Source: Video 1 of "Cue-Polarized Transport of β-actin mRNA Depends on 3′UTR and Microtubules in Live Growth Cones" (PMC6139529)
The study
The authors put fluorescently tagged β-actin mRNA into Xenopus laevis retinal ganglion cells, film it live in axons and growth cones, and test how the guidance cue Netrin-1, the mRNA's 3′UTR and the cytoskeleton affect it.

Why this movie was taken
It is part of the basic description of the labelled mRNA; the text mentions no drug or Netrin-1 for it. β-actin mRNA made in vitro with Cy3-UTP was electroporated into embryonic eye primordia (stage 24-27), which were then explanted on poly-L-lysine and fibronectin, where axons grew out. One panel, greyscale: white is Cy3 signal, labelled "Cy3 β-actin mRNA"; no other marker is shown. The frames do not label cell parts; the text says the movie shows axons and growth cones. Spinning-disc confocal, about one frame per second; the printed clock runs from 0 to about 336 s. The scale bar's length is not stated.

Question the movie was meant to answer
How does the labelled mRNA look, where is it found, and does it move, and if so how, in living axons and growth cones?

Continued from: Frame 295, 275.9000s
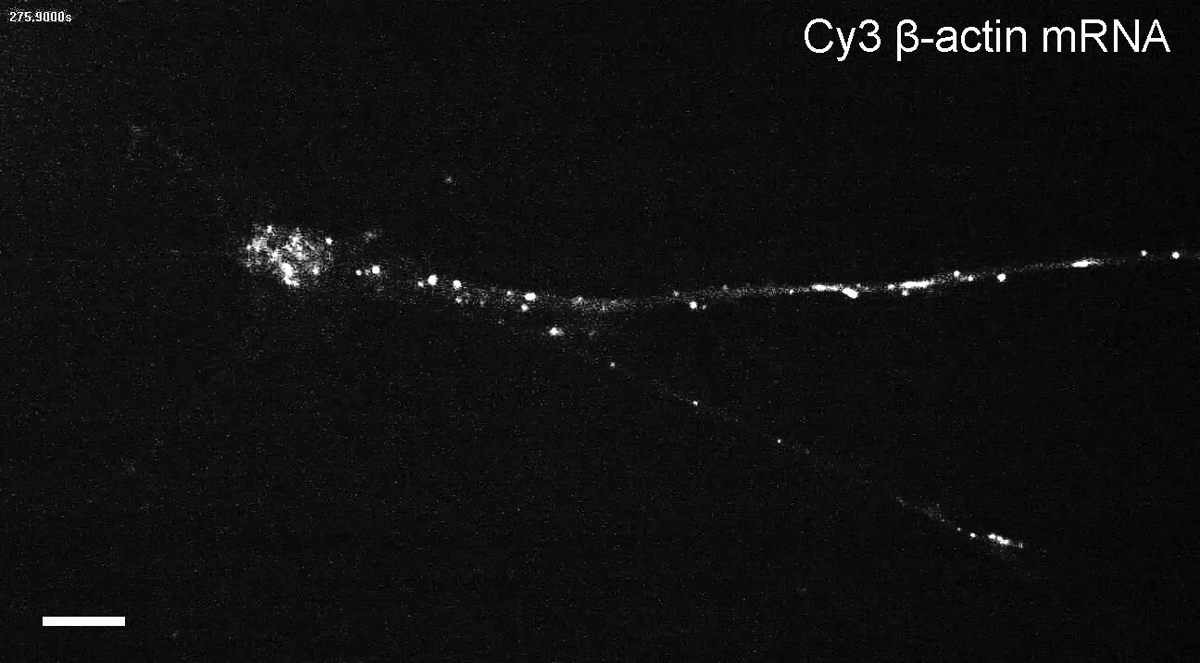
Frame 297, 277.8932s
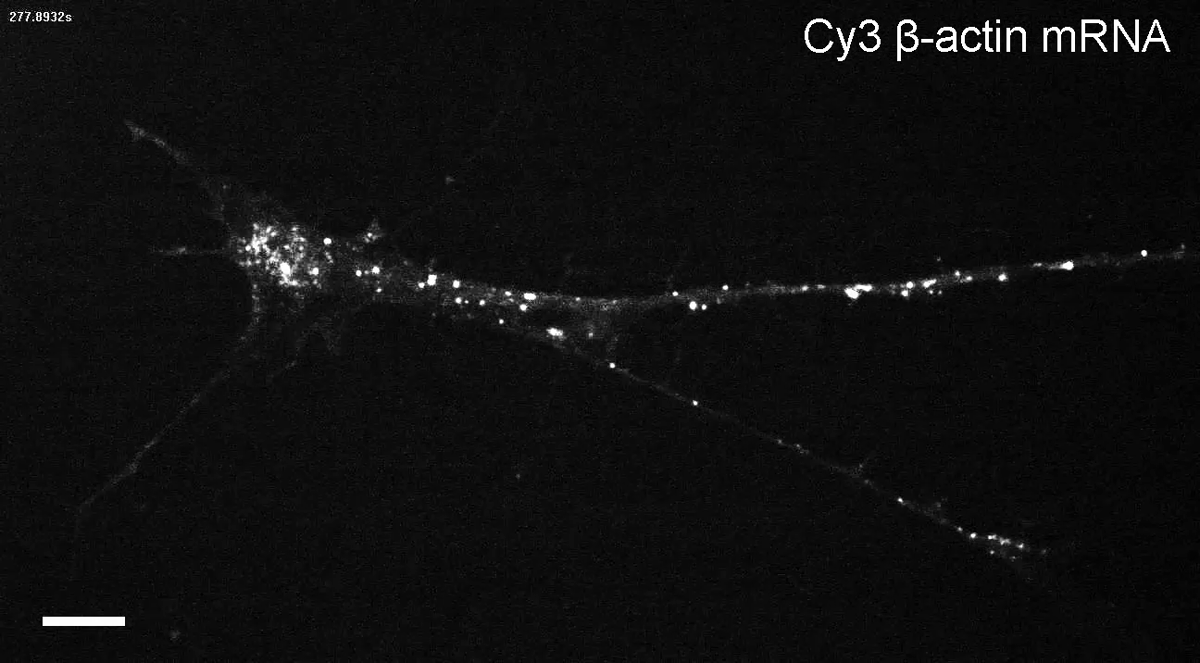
The axon holds most of its β-actin mRNA in place over these two seconds while a few granules keep moving toward the growth cone. Midway along the shaft, two streaked signals shift that way by 277 seconds, one by perhaps a third of a scale-bar length. Both are gone a second later, when the group between them looks broader, so the rear one may have joined it. Nearer the soma, another streak advances about a fifth of a scale-bar length, slows and becomes a compact granule, as expected if a smeared runner stops, probably by motor release or tethering.

Granules in the wide region and thin process keep their positions. The leading veil, filopodia and many fine puncta reappear together, too fast for regrowth or RNA arrival, which confirms that their earlier loss was optical. The central pool and distal cluster again resolve into separate granules, so their coarser look was not fusion.

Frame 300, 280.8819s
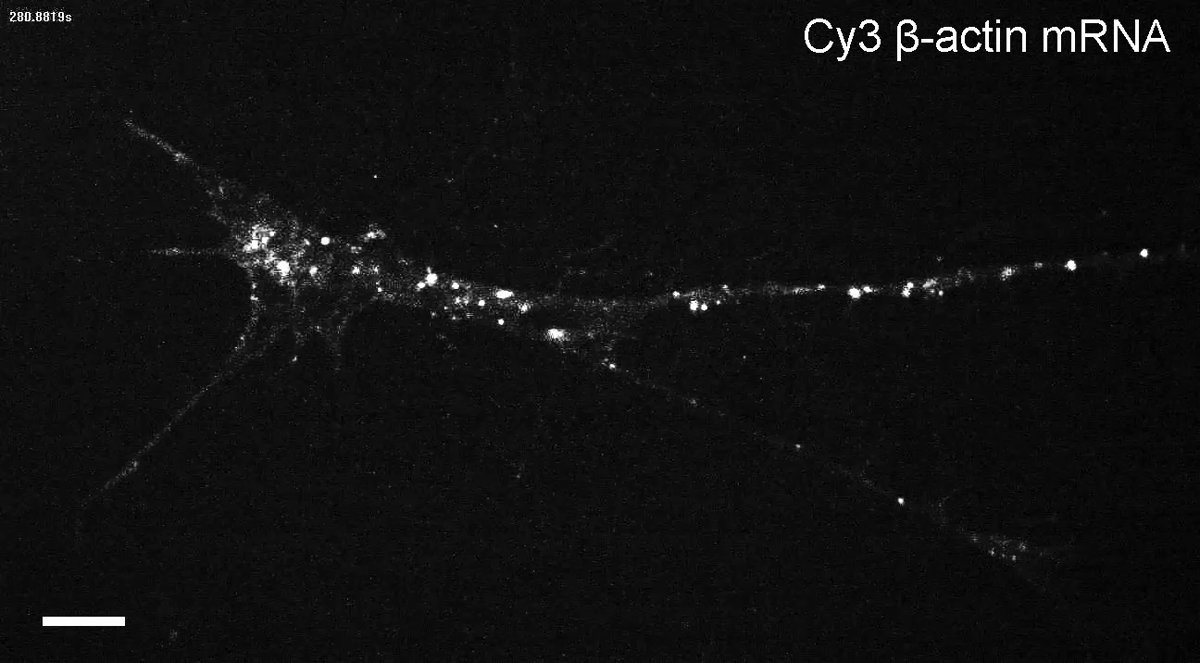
The axon moves one β-actin mRNA granule forward through the wide region while most of its neighbours stay held. A bright, elongated granule just past the junction advances toward the growth cone in each successive second, covering about a third of a scale-bar length in three seconds, until it overlaps a smaller granule that was already sitting ahead of it. A granule right beside its starting point does not move, so the axon as a whole has not shifted. This favours selective transport, probably by kinesin on a shared microtubule, with the runner now meeting a held granule. Whether the two dock, fuse or merely overlap cannot be resolved.

A streak lies along the shaft between two held groups, consistent with continuing traffic, but its direction is unclear.

The coarser central puncta, the grainier veil and the faded granules in the thin process appear together within a second. As before, this is probably optical rather than clustering or RNA loss.

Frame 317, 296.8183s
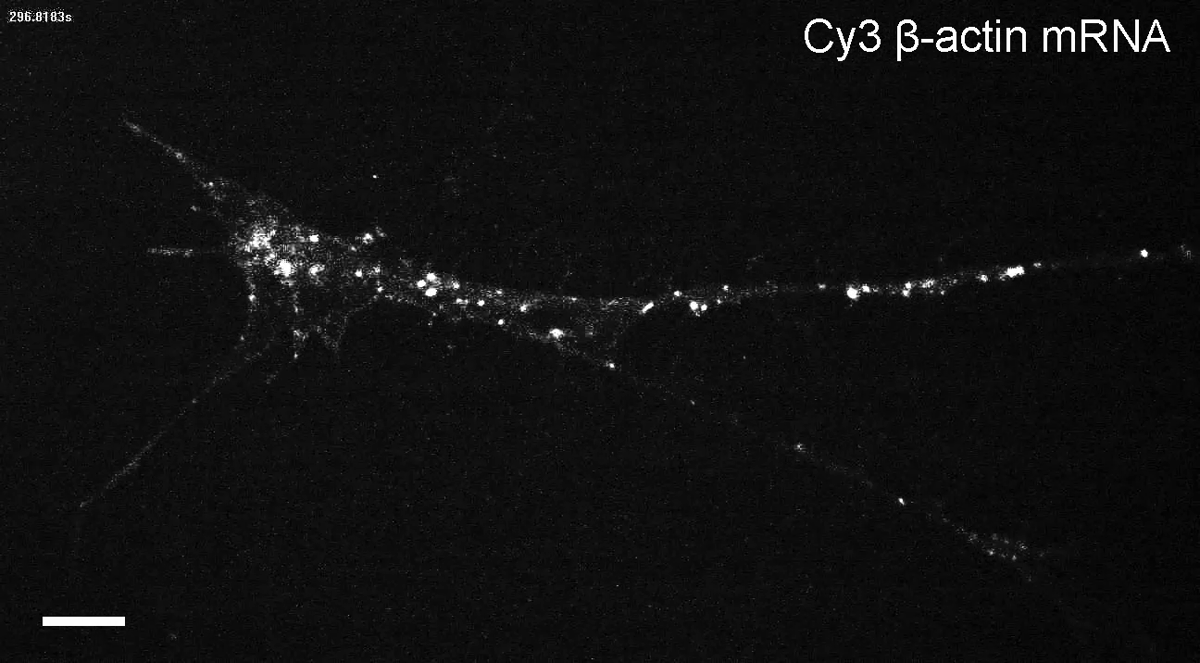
The axon relays two held β-actin mRNA granules toward the growth cone, each parking beside granules already in place. In the wide region, the runner from the previous seconds barely moves for about five seconds after meeting a smaller granule, then creeps off and accelerates. Between about 289 and 297 seconds it covers most of a scale-bar length and ends next to a large granule that has not shifted. The earlier meeting was therefore a pause, not a lasting capture, and a steady run past stationary neighbours fits kinesin re-engaging on a microtubule.

Nearer the soma, a bright granule that had held since the interval began sets off after about 291 seconds and travels roughly two-thirds of a scale-bar length to join a held group. Repeated halts beside other granules suggest shared tethering sites, although crowding on the tracks could also explain them. In the front part of the shaft, a third runner moves about 1.3 scale-bar lengths between 284 and 297 seconds, past granules held at the shaft's mouth, and reaches the branch point, so supply continues.

The thin process's main granules hold, and the central pool persists without a clear arrival.

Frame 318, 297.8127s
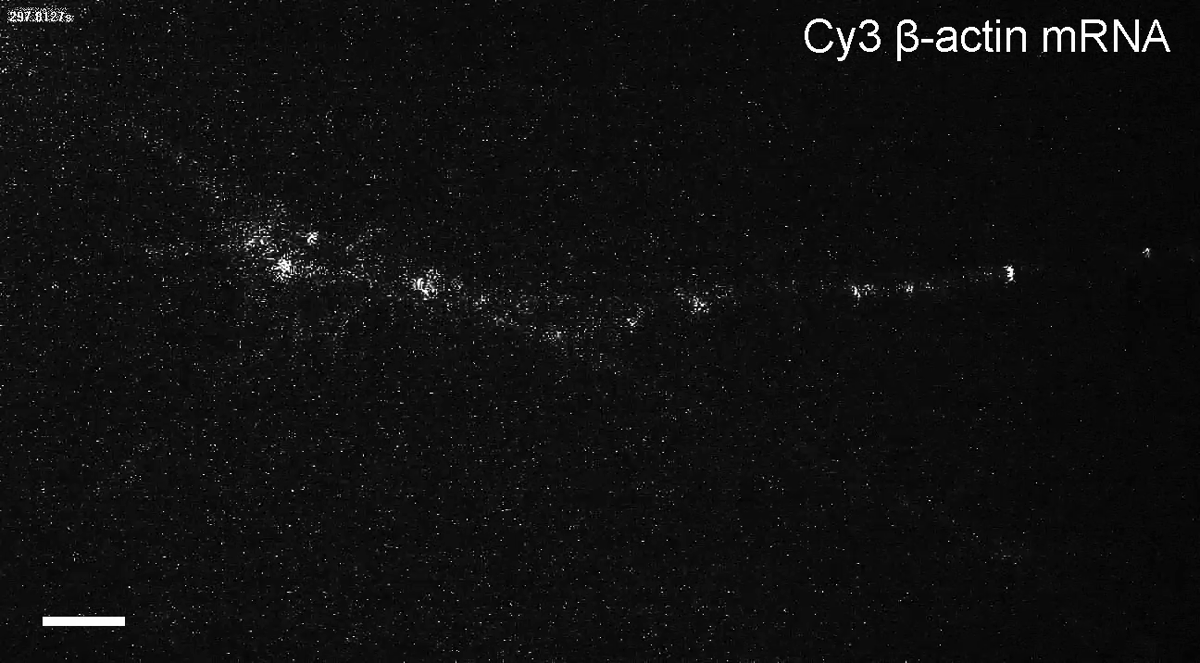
The axon probably keeps its held β-actin mRNA where it was over this single second. The brightest granule groups in the central pool, wide region and shaft are still at their previous positions, although their signal is weak and spread out. The diffuse signal, veil, filopodia and thin-process granules nearly vanish together as noise rises. RNA decay, granule disassembly or retraction would not strike every compartment within a second, so this is almost certainly a loss of focus or signal, and dim granules cannot be followed here.

One granule may still be moving. The streak that lay just past the shaft's mouth is gone, and a faint signal now sits roughly a quarter of a scale-bar length away, on the inner rim of the web between shaft and thin process, while the groups behind it barely shift. If it is the same granule, it has left the path toward the growth cone and is turning toward the thin process, at a speed compatible with kinesin transport, but the poor signal makes that identity tentative.

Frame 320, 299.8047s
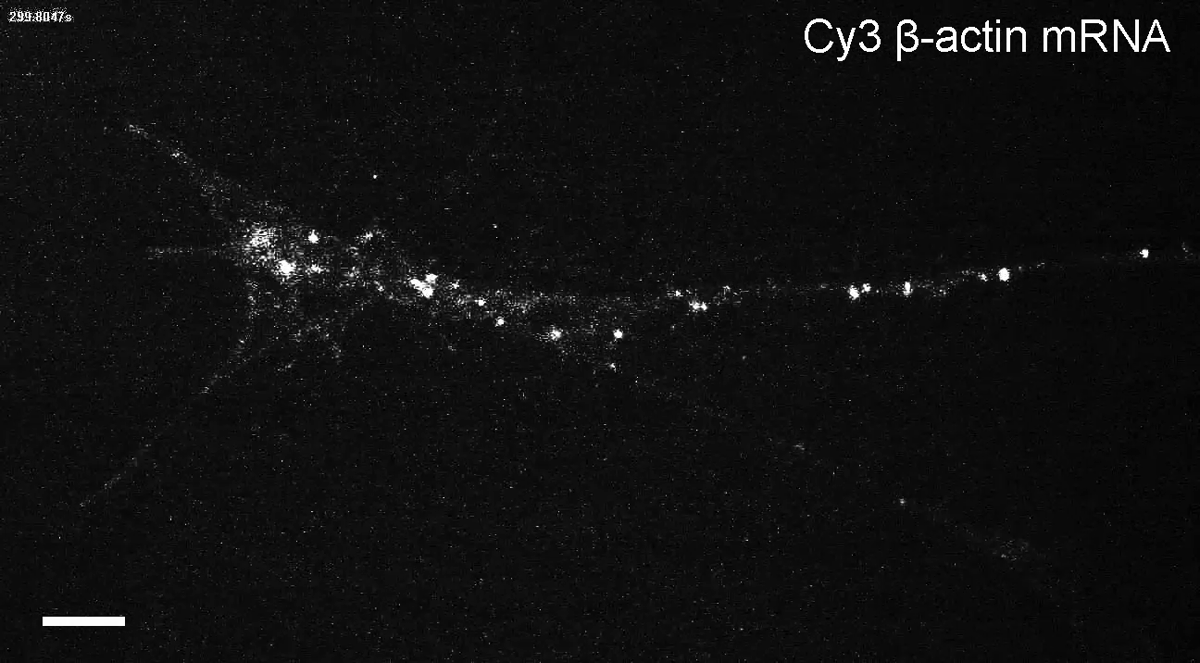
The neuron diverts one β-actin mRNA granule toward its thin process while the rest of its granule pool stays held. The faint signal on the rim of the web advances along it in each successive second and ends as a compact, bright granule, about a fifth of a scale-bar length farther on after two seconds. This strengthens the tentative identification of one granule that came along the shaft and turned at the branch point, although it now covers less distance per second. Its neighbours barely shift, so selective transport, probably by kinesin, remains the best reading; the compact shape fits a slowing runner, but sharper focus may contribute.

The group in the wide region where the last runner parked resolves into at least three touching puncta, so granules that meet there can sit side by side without fusing. The veil and filopodia return within a second or two, and the thin-process granules do so faintly, which confirms that their disappearance was optical.

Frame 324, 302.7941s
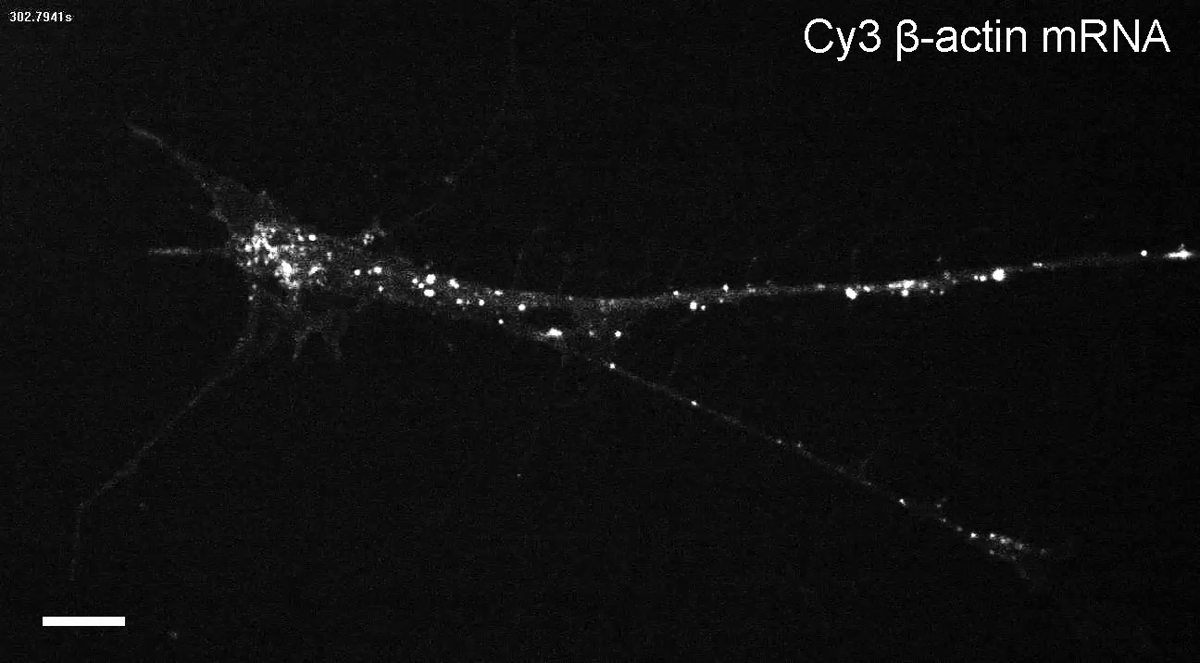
The axon mostly holds its β-actin mRNA in place over these three seconds. The granule that had turned off the shaft now stays put on the rim of the web, short of the thin process, so its slowing ended in a halt, perhaps through motor release or tethering. Its neighbours, the larger shaft groups and a clear granule in the thin process also keep their positions.

The sudden return of fine puncta, filopodia and the distal cluster in the final second is again optical, but it clarifies how the RNA is packaged. The group in the wide region separates into at least four puncta with gaps between them, so their earlier "touching" was largely blur. Granules that stop in the same area evidently can remain distinct, and the central pool likewise holds many small granules of unequal brightness.

Elongated signals mid-shaft and toward the soma, clear only at the end, may be granules in transit. They give no direction, and sharper focus could have revealed signal already there.

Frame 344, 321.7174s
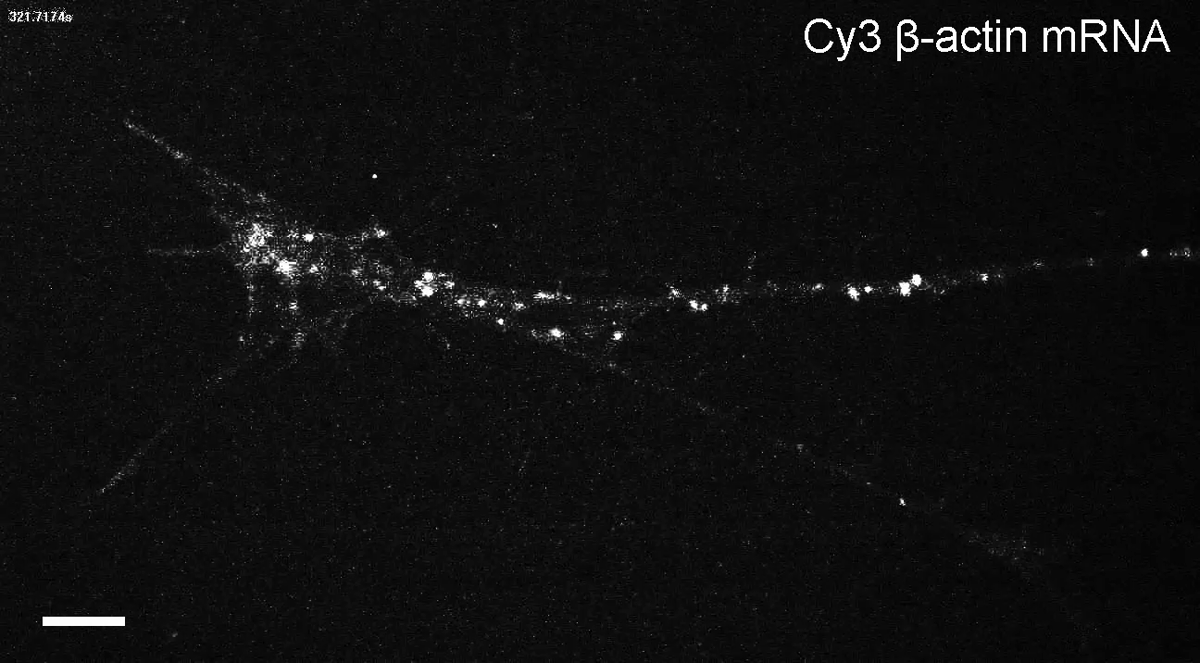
The axon keeps importing β-actin mRNA from the soma side and passes it between held groups. At the soma end of the shaft, a streaked signal passes a granule that does not move and covers about two scale-bar lengths between 303 and 310 seconds, when a held group farther along becomes larger and elongated, so it probably joined that group.

From about 310 seconds, a bright granule leaves this group and covers most of a scale-bar length toward the growth cone, fast at first and then slowing, until it parks beside the next group by 319 seconds. Smaller granules stay behind. Whether the newcomer ran on or a held granule was released cannot be resolved, but fast onset and gradual slowing fit kinesin engaging and then disengaging or meeting crowded tracks. Nearer the growth cone, another streak covers about two scale-bar lengths of shaft between 307 and 315 seconds and goes on through the junction into the wide region, without stopping at the granules held on the way.

The granule parked on the rim of the web, the thin process's main granules and the central pool hold. The final loss of fine puncta and faint processes is again probably optical.

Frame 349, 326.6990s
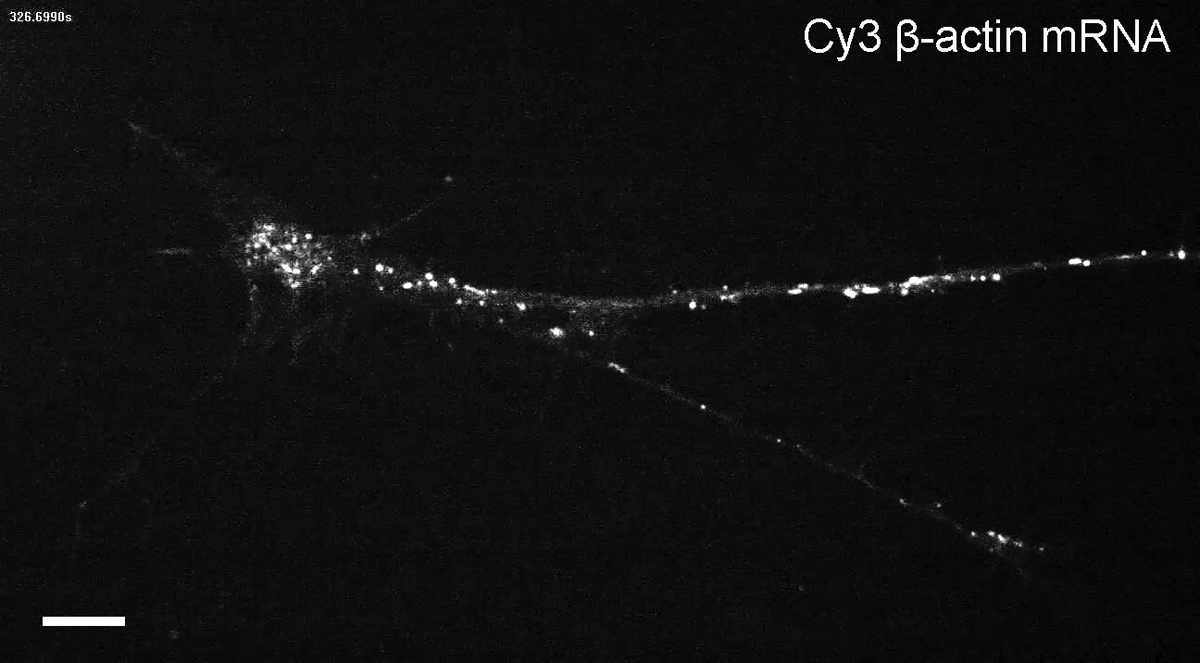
The axon passes one β-actin mRNA granule into its thin side process and moves others toward the growth cone. The granule that had come from the shaft and parked at the rim of the web shifts little by 322.7 seconds, then crosses to a dimmer granule on the process, a bit over a third of a scale-bar length in all. They end as an elongated pair along it. The stop on the rim was therefore a pause on the way into the branch, probably ended by a motor re-engaging on microtubules that lead into it, although diffusion or membrane movement could explain so short a step.

In the wide region, a held pair separates. One granule advances about a quarter of a scale-bar length within three seconds, then stops, while its partner stays. Behind them, a streaked signal advances toward this group, slows, then streaks again, consistent with intermittent kinesin engagement.

The central pool holds. The veil's fading and the sharper distal cluster in the last second are probably optical, so the more visible filopodium beyond the side protrusion is not good evidence of growth.

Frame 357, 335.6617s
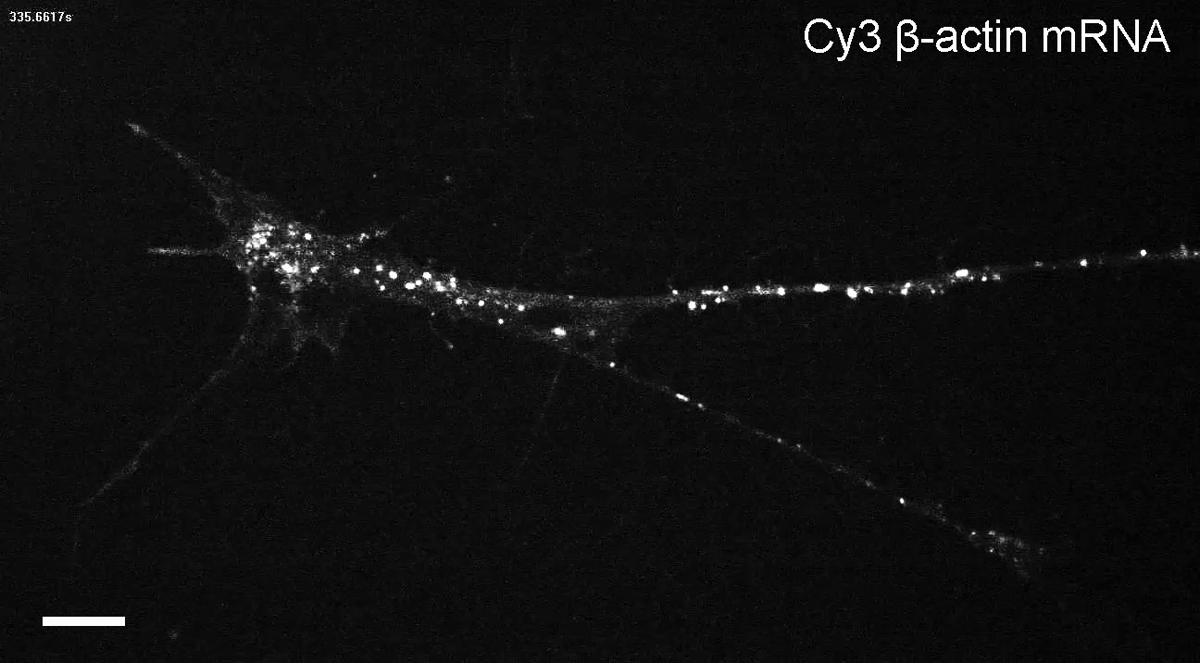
The neuron carries β-actin mRNA into its main axon and its thin process at the same time. In the thin process, the pair formed just past the branch point separates: one granule stays, while the other creeps outward and then runs faster after about 332 seconds. It covers nearly a scale-bar length in nine seconds. This directed, accelerating run makes motor transport, probably by kinesin on branch microtubules, more likely than diffusion beyond the branch point.

From the soma side, a streaked granule covers about 1.4 scale-bar lengths, mostly before 334 seconds, then slows beside granules already held. Mid-shaft, streaked signals advance past a granule that never shifts, consistent with successive runners passing tethered RNA.

The veil and filopodia reappear together within about two seconds, so this is optical, not growth. The central pool persists without a clear arrival. Through the movie, most granules stay held while a minority run and pause, mainly toward the growth cone but sometimes backward.

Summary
This retinal ganglion cell axon holds most of its labelled β-actin mRNA in discrete granules and ferries a minority between stopping places. From 0 s, granules crowd the probable central domain of the growth cone and line the shaft and a thin process; the veil and most filopodia hold few. Fast runs toward the growth cone cross the shaft from the first seconds and recur at a fairly steady rate, roughly four or five a minute, at about a quarter of a scale-bar length per second. Backward motion is rarer and mostly slow: stepping in the shaft (15-75 and 111-121 s) and one run in the thin process (77-90 s). Granules enter the thin process from 13 s, and three shaft runners turn into it (97-101, 181-186 and 294-327 s). Granules plausibly reach the central pool at 96-104, 215-222 and 255-266 s. Runs that stop and restart, pass stationary neighbours and go both ways fit kinesin and dynein on microtubules, although neither is labelled. Between 0 and 160 s the leading veil narrows to a spike and a filopodium becomes longer, without visible granules in them. Late fading and recovery, for example near 276 and 300 s, is probably optical.

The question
The movie answers the descriptive question clearly for this one neuron. The mRNA appears as puncta of unequal brightness over faint diffuse signal, in the shaft, thin process and central growth cone, but rarely in the periphery (0, 160 and 336 s). It moves: most granules hold or jostle, while some make directed, interrupted runs, mainly toward the growth cone (8-14, 190-200 and 303-310 s) or out along the thin process, and sometimes backward. The mechanism is answered only partly. Motors, microtubules and RNA integrity are not shown, arrivals in the central pool are hard to resolve, crossing granules blur identities, and the unstated scale prevents absolute speeds.

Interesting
1. Granules stay near the same sites for minutes while others stop beside them or run past. A granule near the shaft's mouth and one in the wide region occupy nearly the same places at 0, 160, 276, 300 and 336 s. These could be docking or translation sites, or track obstacles; in other retinal axons, RNA granules sit on late endosomes, which often pause on mitochondria (PMC6333918). Confidence is high for persistence, low for function. Test: co-image mitochondria, endosomes, microtubules and nascent translation.

2. The branch point sorts RNA: some shaft runners go on to the growth cone while others round the web's rim into the thin process, at speed or after a pause of over 20 s (300-322 s). This could share supply between branches. Confidence is high for the route, low for what chooses it. Test: label microtubule plus ends and track granules with motors inhibited.

3. The veil and filopodium reshape without visible granules. Remodelling may use existing actin, or RNA too dim to detect. Confidence is moderate for the shape change, low for the cause. Test: single-molecule FISH, actin imaging and local translation block.

